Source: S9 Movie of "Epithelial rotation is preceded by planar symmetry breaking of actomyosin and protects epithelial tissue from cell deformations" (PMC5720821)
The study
In the fly ovary, each egg chamber is wrapped in a single layer of follicle cells that normally migrates around the chamber's anterior-posterior axis, along the surrounding basement membrane. The authors use high-speed confocal imaging of cultured egg chambers to study non-muscle myosin II at the basal surface of these cells, and how it relates to tissue rotation and cell shape.

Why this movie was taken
It is one of the drug treatments. A stage 7 egg chamber was treated with CK-666, an Arp2/3 inhibitor used to deplete actin protrusions (stated protocol: 250 µM, about 1 h). Green is MRLC::GFP, the myosin II regulatory light chain (stated stocks carry it in a sqh null background); red is a membrane dye (CellMask Deep Red) marking cell outlines. Single panel, basal surface, anterior left; rotation would normally run up or down. One frame every 6 s, clock 00:00 to 09:54 (min:s). Scale bar 5 µm.

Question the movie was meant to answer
With Arp2/3 inhibited, how do the follicle cells behave in position and shape, and where is myosin II located and how does it move within each cell?

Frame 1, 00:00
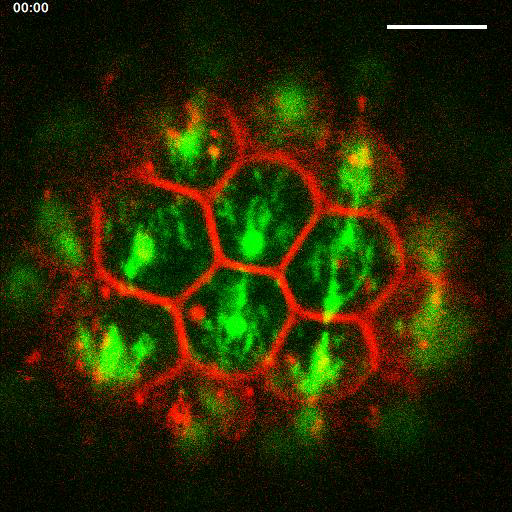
The follicle cells form a one-cell-thick epithelium whose basal surfaces face the basement membrane. In untreated egg chambers at this stage, each cell crawls circumferentially, perpendicular to the anterior-posterior axis: Arp2/3-branched actin pushes out leading-edge protrusions, integrins grip the matrix, and parallel basal actin bundles carry myosin II. Joined by their junctions, the cells move as a sheet, rotating the chamber. In other work, CK-666-treated follicle epithelia neither migrate nor protrude appreciably (PMC9576270), so this movie can ask what myosin does when that drive is missing.

At this moment the cells form a closed polygonal mosaic, with fairly smooth shared membranes and no obvious protrusions, consistent with Arp2/3 inhibition, though this dye could miss fine ones. Myosin II, reported by MRLC::GFP, is concentrated in one or two dense clusters per cell, mostly medial, rather than along the cell borders. In the study's rotating untreated stage 7 chamber, the dense mass instead sits near each cell's lagging end. Here the clusters lie at different places in different cells, so that shared front-to-back order is probably lost. Thinner streaks extend from the clusters, mostly along the would-be rotation axis, so the basal cytoskeleton probably keeps its planar alignment. In the posterior cell a streak reaches the border and lines up with myosin in the next cell, whose tip stops just short of it, perhaps where contractile bundles anchor at the junction. Tissue curvature puts the flanking cells at a different depth, so their brightness is not comparable.

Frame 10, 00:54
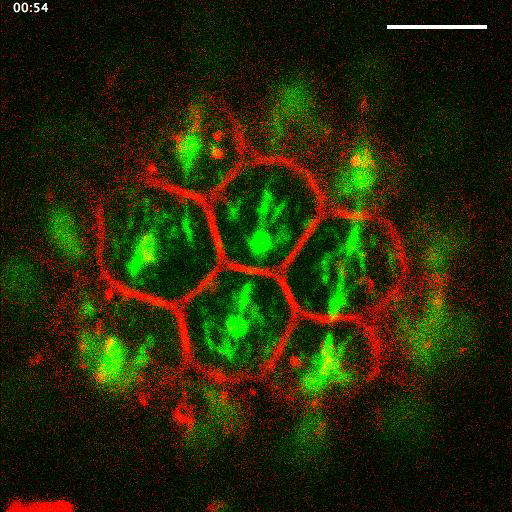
The follicle sheet has stayed put while myosin II keeps remodelling inside each cell. Over 54 s the junction vertices move only about 0.1 µm, and all the cells shift together, which looks like drift of the chamber. The study's untreated stage 7 chamber rotates at roughly 0.6 µm per minute, so the treated cells probably lack traction from Arp2/3-driven protrusions, though a minute is a short test. Cell outlines and neighbours are unchanged.

The fine MRLC::GFP streaks rearrange within tens of seconds. In the two central cells, hazy strands beside the dense medial cluster resolve into a sharper bar aligned with the rotation axis, and in the lower one speckles gather into a second, smaller aggregate. Filament contraction, or local assembly and loss of minifilaments, could do this. The dense clusters persist with little displacement, so myosin activity here neither carries the cells along nor visibly deforms their borders.

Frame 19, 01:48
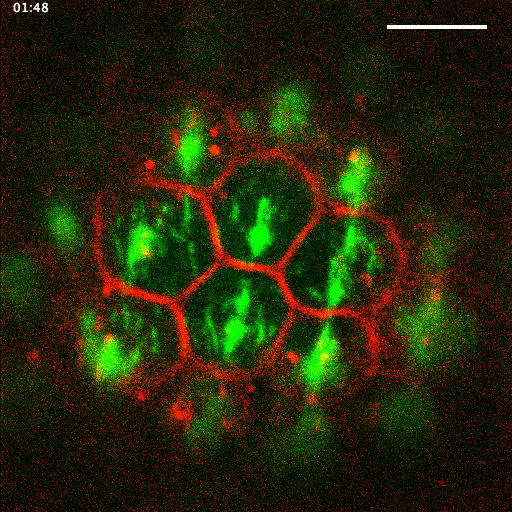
The follicle cells still do not travel, while myosin II gathers into fewer, tighter bundles along the would-be rotation axis. All junctions shift together by less than 0.2 µm, mostly along that axis, with no neighbour exchange. That fits chamber drift, although very slow residual rotation cannot be excluded.

In the upper central cell, the diverging strands above the dense cluster give way within about 30 s to one bar. In the lower central cell, the small aggregate joins the main cluster, which lengthens along the same axis while new side streaks form beside it. Contraction of actin bundles by myosin, local minifilament turnover or both probably drive this, though slight defocus may also dim the finest strands.

The anterior cell's short rod becomes a long, thin streak, so not all myosin is condensing. In the posterior cell, two myosin masses that lay near opposite borders, joined only by a thin streak, fill in to make one nearly continuous bar. Its ends now almost meet the myosin of the cells on either side. Junctions may transmit tension between these bundles, yet the borders do not visibly buckle or shorten.

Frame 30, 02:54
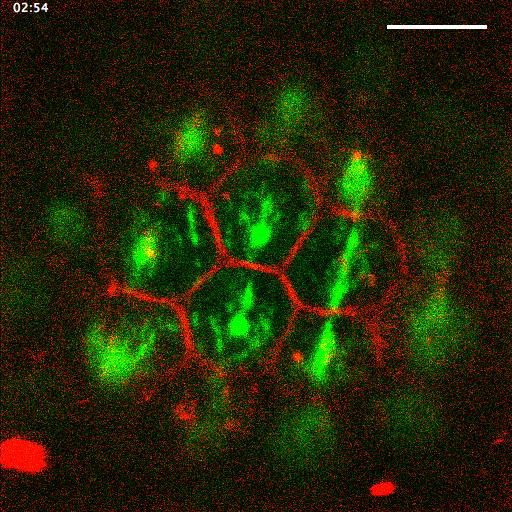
Myosin II keeps cycling between splayed strands and compact bundles, while the follicle cells go nowhere. The junctions shift together by about 0.15 µm, mainly toward the posterior, so this is again drift rather than rotation, and no cell changes neighbours.

The posterior cell shows the clearest change. By about 02:06 the adjoining cell's myosin has closed the short gap at their shared border, so the two bars meet tip to tip. The posterior cell's own myosin opens into a sharp fork, then the side branch disappears within about 20 s, leaving one straight bar running nearly from border to border. The branch may have zipped into the bundle under contraction or simply disassembled. The straightness suggests tension, yet the borders do not visibly pull in, so pulls on their two sides may balance, or matrix adhesions may bear the load.

Elsewhere, the central cells' dense clusters round up; the lower one sits slightly nearer the cell's middle. The upper cell's single bar splays again, so the earlier gathering into fewer bundles was reversible there, not a steady trend. The anterior cell's long streak shortens into a thicker rod.

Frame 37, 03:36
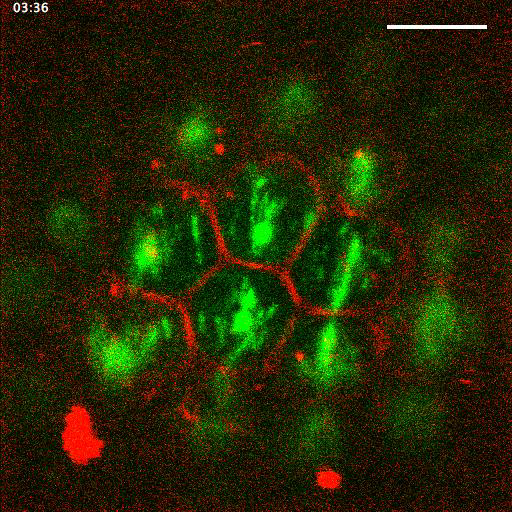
The follicle cells stay put while their medial myosin II changes which borders it reaches. Junctions shift together by only about 0.1 µm, mainly posteriorly, so there is still no sign of rotation or neighbour exchange.

In the posterior cell, the straight bar pulls back by roughly half a micron from one border, and myosin in the adjoining cell also recedes there. The end-to-end link at the opposite border persists. The vacated border does not visibly spring back, so the bar either carried little tension there or other anchors took the load; local disassembly or slight defocus could also open such a gap.

The lower central cell's rounded cluster lengthens again, merging with the streak beside it, and an oblique strand now runs from it toward the border. The upper central cell's strands reach farther from a cluster that stays in place. Near its posterior border, the lower anterior cell condenses a faint patch into a short rod over about 30 s, probably by local minifilament assembly or contraction. Compaction and extension thus seem to proceed independently in each cell.

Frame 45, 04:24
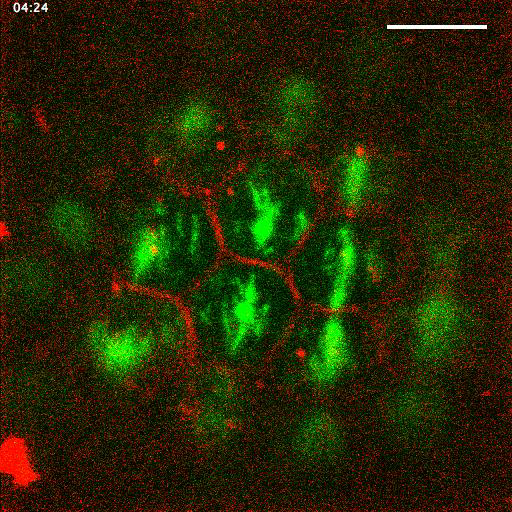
Medial myosin II keeps forming and losing its connections to cell borders, and the follicle cells still do not migrate. Junctions shift together by only about 0.15-0.2 µm. The shift lies mostly along the rotation axis this time, but it is still well below normal speed, so drift or slight residual motion could explain it. Neighbours are unchanged.

In the lower anterior cell, the arm that had reached toward its posterior border, with its short rod, fades over about 30 s while the main cluster remains. The arm could be disassembling or being drawn into the cluster, and nearby membrane dimming means a small focus change may contribute.

The posterior cell does the opposite: its bar lengthens and bends toward the border it had left, nearly rejoining the neighbour's myosin, while its other end-to-end link persists. In the lower central cell, the oblique strand withdraws from the border and the dense cluster itself moves about 0.4 µm along the rotation axis, toward the border shared with the upper central cell, more than the junctions do. A pull on the cluster or lopsided turnover could shift it so. The anterior cell gains a second thin streak parallel to the first, so planar alignment outlasts individual bundles, without obvious border deformation.

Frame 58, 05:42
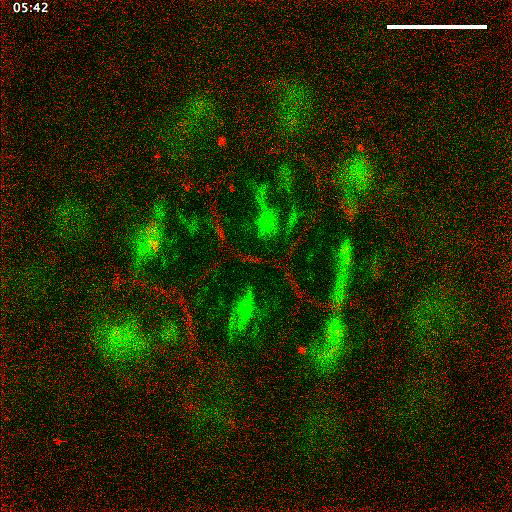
Myosin II mostly compacts in this interval, but each follicle cell still does so on its own schedule, and none of the cells migrates. Junctions shift by only about 0.1-0.3 µm in 78 s, mainly along the rotation axis, well below normal rotation speed, with no neighbour exchange.

In the lower anterior cell, a myosin patch builds up over about 30 s, from 04:30, beside the posterior border and roughly half a micron from where the earlier rod had faded. It then rounds up and moves a few tenths of a micron inward, while the main cluster loses its arms. The membrane there does not sharpen as the patch appears, so renewed assembly is likelier than refocusing. The inward movement suggests contraction toward the medial network, though turnover biased to the inner side could look similar.

The lower central cell's spiky cluster condenses into a spindle as its arm toward the upper central cell shortens, whereas the upper central cell adds a strand. The anterior cell's paired streaks break into shorter pieces. The posterior bar retreats again from one border, losing about 0.7 µm of length, but keeps its other end-to-end link.

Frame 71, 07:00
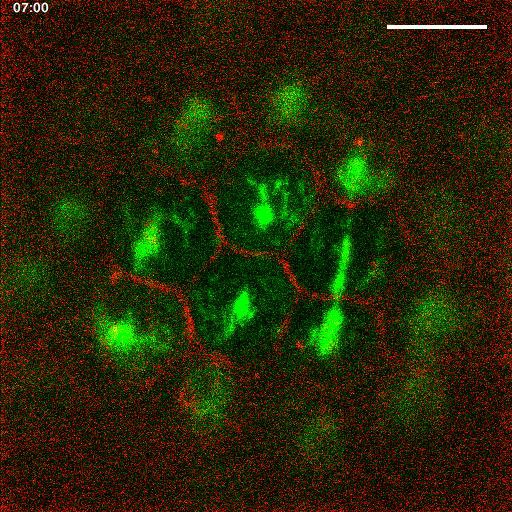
Medial myosin II keeps reorganising around persistent clusters while the follicle cells make no clear migratory progress. Borders, membrane puncta and myosin clusters shift together by roughly 0.2-0.3 µm in 78 s along the rotation axis. This is still below typical untreated speed, so drift and slow residual rotation both remain possible. Neighbours and cell shapes are unchanged.

In the upper central cell, the neck joining the dense cluster to its arm breaks within about 24 s. The cluster rounds up, then new thin strands appear beside it over the next minute and reach it again. The cluster may be a contractile hub whose peripheral minifilaments turn over, but it is not fixed: since the start it has crept about 0.7 µm away from the junctions below it, toward these strands. The lower central spindle shortens, then regains an oblique tail.

Beyond the persistent end-to-end link, the neighbour's splayed myosin narrows and its far end draws about half a micron closer to the shared border, in line with the posterior cell's bar, itself now thinner. Contractile bundling could do this, though the early narrowing coincides with a small focus change. Their shared border shows no obvious buckling.

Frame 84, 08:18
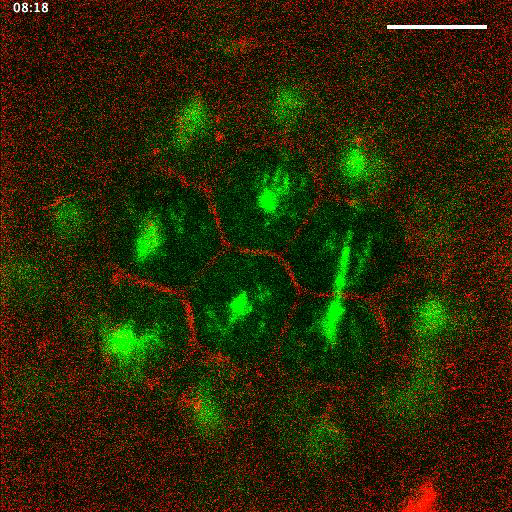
Myosin II now moves within a cell whose borders stay still. In the upper central cell, the dense medial cluster speeds up and shifts by about 0.7 µm along the would-be rotation axis, toward its fan of strands, crossing the middle of the cell, while the surrounding vertices move by no more than about 0.2 µm. Strands anchored near the far side may be reeling it in, although minifilament assembly ahead and loss behind would look similar. The absence of progressive junction movement also makes drift a better explanation for the previous interval's shift than slow, steady rotation.

In the posterior cell, faint myosin beside the bar resolves into thin parallel strands, so bundles can still align without visible migration. Across the persistent link, the neighbour's rod loses its side foot, tapers and shortens by about half a micron toward the shared border, while the two bars press closer together there. A focus change around 07:36 may contribute to the thinning, but both bars have now become shorter on the side away from their link. Their shared border stays straight, consistent with balanced pulls or load borne by the matrix.

The lower central cluster keeps its oblique tail for about a minute. A second thin strand meets the tail's tip in a V by 07:36, then both largely disappear.

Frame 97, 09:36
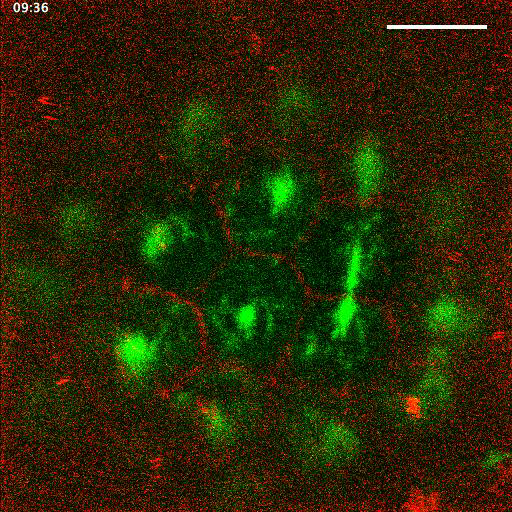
The upper central cell's myosin II cluster now merges with the strands it had been approaching. Over about 50 s the fan shortens and disappears into a single compact mass, which ends roughly 0.5 µm farther along the would-be rotation axis after subtracting sheet motion. This supports the idea that contraction draws the cluster and its strands together, though biased minifilament turnover remains possible.

New myosin also forms away from existing clusters. In the neighbour beyond the posterior cell, scattered speckles appear by 08:42, and some gather into a small aggregate near the anterior border by 09:24, while the rod shortens a little more toward its link with the posterior cell's bar. The lower central cell assembles a thin strand beside its cluster. The strand first runs straight along the rotation axis, then bows around the cluster, so it is either bent by local forces or rebuilt in a curve.

Borders and most clusters shift together by about 0.5 µm, mainly posteriorly and after 09:00. The smaller component along the rotation axis runs opposite to the earlier shift, which steady rotation would not do. Late membrane dimming suggests drift with some defocus. Neighbours are unchanged: local myosin activity continues without visible migration.

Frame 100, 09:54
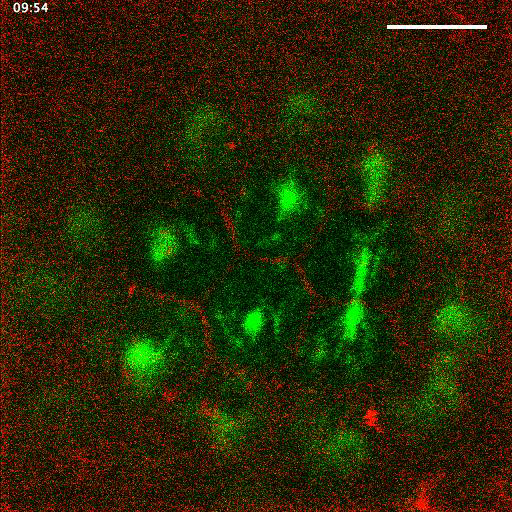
The whole chamber slips about 0.4 µm in 18 s, diagonally toward the posterior, but this is probably not migration. Borders, vertices, dense myosin II clusters and even the out-of-focus flanking cells move together, and active rotation would not predict the large posterior component. Neighbours and cell shapes are unchanged.

Within the sheet, myosin II keeps remodelling. Beyond the posterior cell, the neighbour's main cluster narrows along the bar's axis while finer strands fan out behind it; the recent small aggregate loosens slightly but persists. The end-to-end link survives, perhaps anchored by actin at the shared junction. In the upper central cell, faint strands gather across the end that the cluster has left, at right angles to most earlier streaks, suggesting fresh assembly behind it.

Over ten minutes, myosin II remained medial and active without clear rotation or progressive cell deformation. At the pace of the study's untreated stage 7 chamber, roughly 0.6 µm per minute, the cells would have travelled nearly 6 µm. This is consistent with Arp2/3-dependent protrusion providing the travel, though one treated chamber cannot prove it.

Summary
Follicle cells normally rotate the egg chamber by crawling over the basement membrane, using Arp2/3-built protrusions, matrix adhesions and basal actin bundles that carry myosin II. Under CK-666, the cells stayed as a closed polygonal mosaic from 00:00 to 09:54, with no neighbour exchange or obvious protrusions. Junctions crept about 0.7 µm along the rotation axis by 07:00, then reversed, and ended about 1 µm away, mainly posteriorly, after a slip of the whole chamber. Most of that is probably drift.

Myosin II stayed active throughout. Dense medial clusters persisted while finer strands, mostly along the would-be rotation axis, appeared, merged and vanished within tens of seconds, out of step between cells. The posterior cell's two myosin masses joined into one bar that met its neighbour's myosin end to end by about 02:06. Both bars then shortened, with interruptions, toward that shared border. In the upper central cell, the cluster crept and then sped up, crossed the cell's middle by 08:18 and merged with a fan of strands by 09:36. Contraction, minifilament turnover or both could drive these changes; the cell borders showed no clear response.

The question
The movie answers this largely by comparison. On position and shape, the cells neither rotate clearly nor deform progressively (compare 00:00, 04:24 and 08:18): the study's untreated stage 7 chamber moves about 0.6 µm per minute, and here four measured cell areas vary by only about 2% over the first eight minutes. Very slow rotation cannot be excluded, and late dimming of the membrane limits shape measurement. On myosin, MRLC::GFP is medial-basal, in clusters and bars, with little along the borders except where bars end. Untreated cells instead keep their dense mass near the lagging end; here no such shared position remains. Its movement is mostly local remodelling (02:54 to 04:24) plus displacement of clusters (most clearly 07:00 to 09:36), with no shared direction across cells. The study's Latrunculin A chamber is equally still but its myosin hardly remodels, so arrest alone does not freeze myosin, and an actin network that survives Arp2/3 inhibition probably supports the movement. One chamber per condition cannot show that losing Arp2/3 activity causes the arrest, although other work also finds CK-666-treated follicle cells non-migratory and almost without protrusions (PMC9576270).

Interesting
1. Myosin bars in the posterior cell and its neighbour meet across their shared border from about 02:06 to 09:54, while their far ends draw in: the posterior bar goes from about 4.5 to 2.8 µm, and the neighbour's far end from about 3.8 to 1.9 µm from the border. A junctional or matrix anchor may hold the link while each bar contracts or disassembles from its free end. I am confident of the alignment and shortening, though changing focus in the neighbour adds uncertainty to its length, and unsure of mechanical coupling. Cutting one bar by laser while imaging E-cadherin and integrin would test for recoil in the other.

2. The upper central cluster moves roughly 2 µm along the rotation axis relative to nearby junctions over the movie. The lower central cluster wanders by up to about 1 µm, reversing twice, and ends near where it began. Internal flow may thus be possible without cell travel or a common direction. The displacement is clear; transport versus biased turnover is not. Photoconverting labelled myosin in the cluster would separate them.

3. In the lower anterior cell, a myosin rod near one border faded by 04:24 and a patch built up about half a micron away from 04:30 to 05:00, suggesting a border region where assembly recurs. My confidence is low to moderate: the membrane did not sharpen as the patch formed, but this cell lies partly out of focus. Z-stacks with actin, active Rho and adhesion reporters could test whether a marked site precedes reassembly.

